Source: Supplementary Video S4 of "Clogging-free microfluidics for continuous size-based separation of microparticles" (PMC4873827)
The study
The authors build a lateral-flow chip with a diagonal line of micro-pillars that separates particles or cells by size, and test what adding a low-frequency oscillation to the fluid, not to the filter, does to filtration. A piezoelectric actuator touching the inlet tube makes the oscillation.

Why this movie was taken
It tests the device on human blood (diluted with phosphate buffered saline) spiked with ethanol-fixed MDA-MB-231 breast cancer cells. It is a colour optical microscope view, single panel, after a title card. The pale rounded blocks are SU-8 pillars (35 × 25 µm, gaps 7 µm). Sample enters from the left and the outlet is on the right. The cancer cells carry GFP, but this does not appear to be a fluorescence view. Sample flow 0.2 ml/h, buffer 0.1 ml/h, actuation 130 Hz. Filtration begins without oscillation, which is applied later; the exact moment is not stated. Playback is 0.03 × real time; no clock is visible in the frames supplied. Scale bar 50 µm.

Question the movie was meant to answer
How do blood and cells behave at the pillar filter without and with fluid oscillation?

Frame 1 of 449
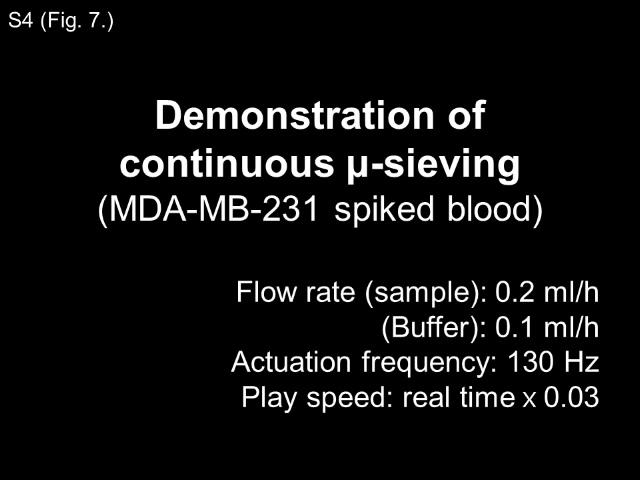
The system is diluted human blood carrying a few large, stiff tumour cells toward a sieve. Red cells, by far the commonest, are flexible discs about 8 µm wide and 2 µm thick; with no nucleus and a spectrin-supported membrane, they can tilt or fold through a 7 µm gap. White cells are nucleated, often 8 to 15 µm across, and squeeze through more slowly. MDA-MB-231 cells are usually larger still, and ethanol fixation has killed them and coagulated their proteins, so they should deform little and cannot crawl or actively adhere. Whatever they do here is passive mechanics, and living tumour cells would probably squeeze through more readily.

The diagonal pillar line should let small, pliable cells through while flow sweeps larger ones along it. The weakness is clogging: a cell pressed into a gap by steady flow blocks it and may trap others. The experiment asks whether oscillating the fluid at 130 Hz, one cycle every 7.7 ms, changes this, perhaps by repeatedly relieving the pressure that holds cells in place. Each cycle would last about a quarter-second at 0.03 × playback.

No blood or tumour cell is visible yet: this title card gives only the conditions, so the filter's starting state remains unknown.

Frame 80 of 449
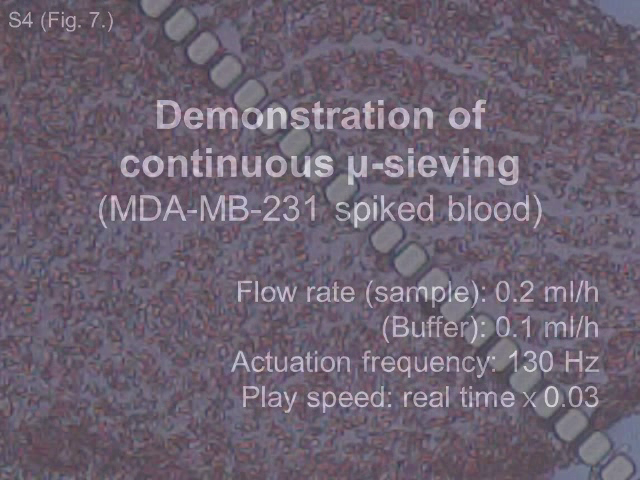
Red cells are already crossing the sieve in one-way flow, while at least one large cell sits seated against it. As the title fades into the view, red cells crowd both sides of the pillar line, their haemoglobin giving the contrast. Many look like short, narrow rods, as discs would if seen edge-on or tilted by shear. Their abundance downstream fits flexible cells slipping through 7 µm gaps.

On the retained side a dark body about 20 µm across, far larger than a red cell, rests at a gap between lower pillars and does not move while red cells stream past. A second, more translucent body lies a pillar or two further down. Steady flow is probably holding them in place, and their size fits tumour cells, although nothing here labels them.

The blood beyond the pillars is not uniform. A few cell-poor lanes lead away from the line, with clear pockets behind some upper pillars and near the dark body. Behind the lower pillars red cells slide along the line more than away from it. Lanes fewer than the gaps suggest that some gaps pass few cells, perhaps because they are partly plugged.

Upstream red cells have not reversed. They slow once, so a weak pulsation may have begun.

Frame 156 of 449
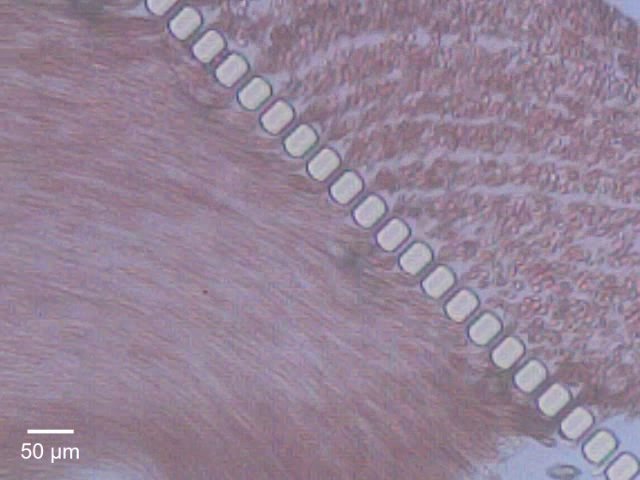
The fluid oscillation has come on and has freed a seated large cell from the sieve. Upstream red cells began to stop and reverse within a few milliseconds of the fade, and the swing then grew for about 45 ms. They now smear into streaks during fast strokes and become distinct as they turn, once every 8 or so frames, which fits 130 Hz. The dark body at the lower pillars stayed put through the first weak cycles, then came off about 35 ms after the title cleared, when the swing had grown. This suggests that a threshold of reverse flow is needed to unseat it.

It now swings roughly 45 µm each cycle, mostly along the pillar line and partly off it, and its resting place has crept about two pillars toward the upstream end. It may be a fixed tumour cell, a white-cell cluster or an aggregate. Another large body shows in clear fluid on the retained side as the blood recoils.

Downstream, red cells surge and slow but reverse by only a few micrometres, probably because the narrow gaps resist flow and much of the stroke passes along the retained side. Cell-poor lanes now lie behind most pillars, so more gaps are feeding their own streams. This fits the reopening of partly plugged gaps, though a change in flow direction behind the pillars could also sharpen the lanes.

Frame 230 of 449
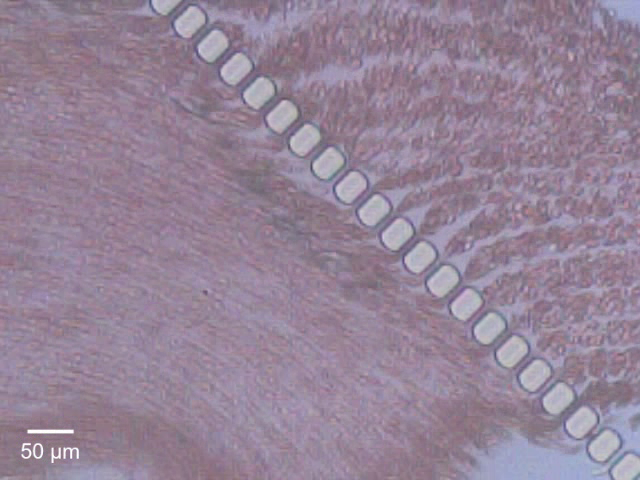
The oscillation is now strong enough to drive flow backward through the sieve, while large bodies gather on the retained side. About nine cycles have passed, roughly 70 ms. Downstream red cells, which earlier barely reversed, now return some 15 to 30 µm toward the pillars on each recoil after moving about 55 to 70 µm away, so drainage continues on balance. Pale, cell-poor slivers on the retained side of the pillars therefore fit clear fluid drawn back through the gaps.

The first dark body has crept a further pillar or two toward the upstream end of the line, and others now line the middle pillars beside it over roughly 75 µm. Some come from lower on the line and creep the same way. Large bodies are therefore collecting there faster than they leave, and the small upstream creep is probably the balance between a forward stroke stopped by pillars and a recoil that nothing stops. In each cycle they come close to the pillars, then swing back along the line and away from it.

Downstream, red cells leave in sharper, separate streams, as expected when each gap feeds its own. The widest clear pockets lie behind the crowded pillars, so the large bodies may briefly screen those gaps. Bright-field contrast cannot tell tumour cells from white-cell clusters.

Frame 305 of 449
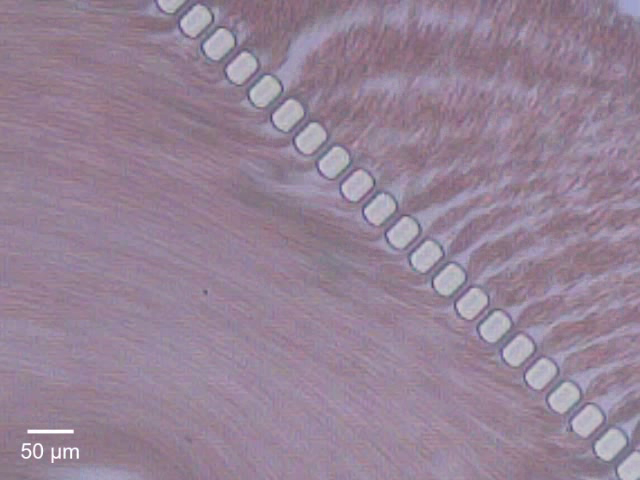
The oscillation is backwashing the filter: about nine more cycles have passed, and each recoil carries downstream red cells some 20 to 30 µm back toward the pillars, roughly 40% of the preceding forward stroke. Pale fluid and rows of red cells then appear on the retained side, so cells nearest the gaps almost certainly recross with the fluid. The same recoil lifts the group of large bodies off the pillars and up to about 90 µm back, mostly along the line and partly away from it.

At the end of the forward stroke the bodies lie directly against the middle pillars. Behind one or two gaps near the upstream edge of the group, the red-cell stream has been nearly missing for the last few cycles, leaving a clear pocket that moves back through the pillars on recoil and returns on the forward stroke. A body there is probably settling on the same gap each cycle, letting fluid past but few red cells. Even so it is lifted off every time, so this is repeated screening rather than a fixed plug.

Red cells have also replaced most of the clear fluid, probably buffer, near the lower pillars and now leave there in separate streams. The large group remains along the middle pillars, with no net advance toward the downstream end.

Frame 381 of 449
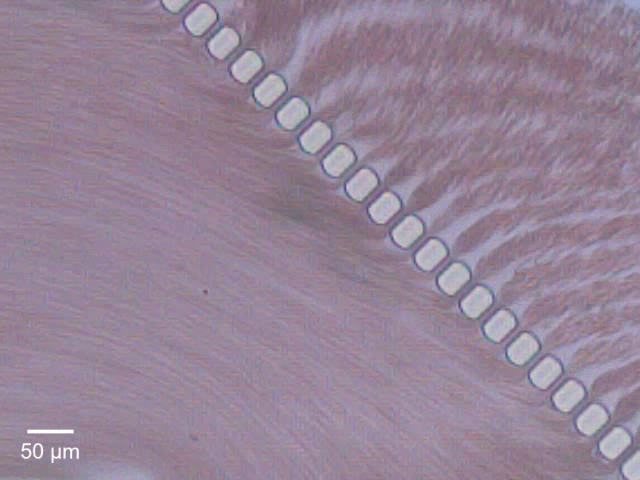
A screened part of the filter has recovered: a gap that had passed few red cells for about five cycles, roughly 40 ms, is feeding a stream again, and the oscillation keeps cycling the large bodies on and off the pillars. Some nine further cycles have passed. In each, the group comes to rest against the pillars, then swings back past roughly two to three pillars and off the line, so even cells too stiff to fold through a 7 µm gap have little time to be pressed in.

The group itself has grown. At the end of the forward stroke it now spans about 150 µm of the line, up from about 100 µm, and the added length lies mainly toward the upstream end. Retained bodies are therefore still accumulating, either by arriving with the blood or by creeping up from lower pillars.

Red cells still leave in separate streams beside and beyond this group. One neighbouring gap loses its stream in a few cycles and regains it, which supports repeated, reversible screening over lasting obstruction.

With no net advance downstream, oscillation is probably preventing seating more than clearing the large cells away. So short a span cannot show whether clogging is avoided over longer runs.

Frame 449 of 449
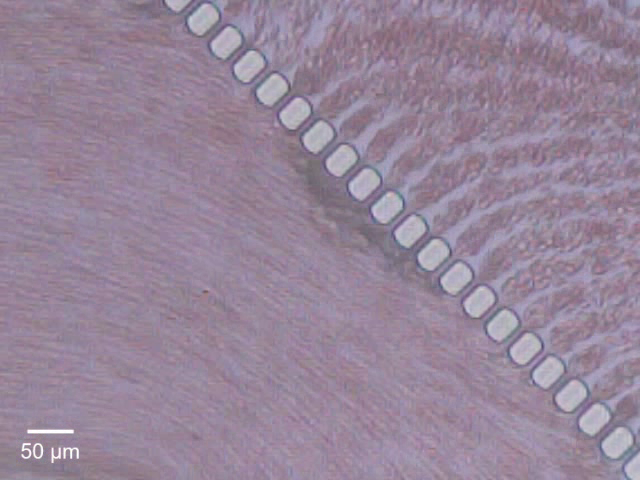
The system holds its regime to the end: red cells drain while each recoil frees the large bodies from the sieve, and about eight more cycles leave no gap lastingly plugged. The group now presses along about five middle pillars, close to the end of its forward stroke. Within the cycle just completed it swung nearly 90 µm, about 75 µm along the line and 45 µm off it, then returned as one band. Keeping its shape suggests a loose clump, although neighbouring cells carried by the same flow would also move together.

On recoil, alternating pale and red-cell-rich streaks appear on the retained side while downstream red cells move 20 to 30 µm back toward the gaps, so red cells are drawn back with the clear fluid. The forward stroke carries them more than twice as far, so drainage still wins in each cycle. Red-cell streams still leave behind most covered gaps, with a clear pocket showing behind one gap in a few cycles, so screening is incomplete.

Oscillation therefore seems to keep contact brief without clearing the group. Its identity is unproven, and the movie shows too little unoscillated flow for a firm comparison.

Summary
The filter separates cells by size and, probably, by how easily they deform. Flexible red cells drain through the 7 µm gaps, while pillars hold back larger bodies. At frame 80 flow was still one-way, a dark body about 20 µm across sat motionless at a lower gap, and only a few cell-poor lanes left the line. Upstream red cells began reversing at frames 82 to 88, and the swing grew until about frame 130. The seated body came off at about frames 112 to 120, and by frame 165 most gaps fed separate red-cell streams. The freed body then swung roughly 45 µm per cycle and crept about 130 µm toward the upstream end of the line by frame 177. By frame 230 several bodies lined the middle pillars and flow was reversing through the gaps. From frames 305 to 449, forward strokes pressed the growing group against the pillars and recoil lifted it off by up to about 90 µm.

The visible footage spans about 350 ms and 45 cycles. Frames run on without a visible cut: the clear fluid near the lower pillars retreats with the oscillating blood edge over several cycles around frame 232.

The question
The movie answers much of it. Without oscillation, seen only for the first few milliseconds, at least one large body stayed seated and some gaps seemed to pass few red cells. With oscillation, that body was freed, and large bodies then repeatedly touched and left the pillars without lasting wedging. Backwash is visible: later recoils returned downstream red cells 20 to 30 µm toward the pillars, against about 55 to 65 µm per forward stroke. One gap lost its red-cell stream at about frames 283 to 322 and regained it, so screening happens but reverses. The group grew from about 100 to 150 µm and did not move on downstream, so oscillation limits lasting contact rather than clearly sweeping bodies onward. A microfluidic ratchet sorter has been reported to avoid clogging similarly, with reverse flow releasing trapped cells (PMC5529452). In the study's companion movie of a fully clogged filter, the downstream side stays clear at first and red cells emerge only after oscillation starts.

The unoscillated state is brief and partly hidden by the title fade. The movie cannot show how far clogging would have gone without oscillation, or how efficient the separation is. The supplement says several cancer cells had been captured before oscillation, which fits the seated bodies, but this view does not label them.

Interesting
First, large bodies creep toward the upstream end and then swing as one band (frames 144 to 177, 381 and 449). The creep may arise because pillars stop the forward stroke but nothing stops the recoil. The band could be tumour cells bound to platelets, white cells or fibrin, or separate cells in shared flow; I have low confidence in which. GFP imaging with CD45 and CD41 staining, with and without stronger anticoagulation, would test it.

Second, cell-poor lanes appear behind pillar after pillar as the oscillation grows (frames 120 to 165). Reopened gaps would explain this. Pillar wakes and a turn in the downstream flow may also contribute, and deformable red cells are known to be pushed away from walls (PMC4179788). Comparing normal red cells, glutaraldehyde-stiffened ones and beads would help separate these explanations.

Third, red cells nearest the gaps recross on recoil. In other work, red cells took about 0.1 s to recover from stretching, and tens of milliseconds to seconds after passing 7 µm gaps, depending on stress (PMC8303182). That exceeds one 7.7 ms cycle, so some may re-enter still deformed and suffer membrane fatigue. Recrossing is very likely; damage is a guess. High-magnification tracking and free-haemoglobin measurements across oscillation amplitudes would test both.

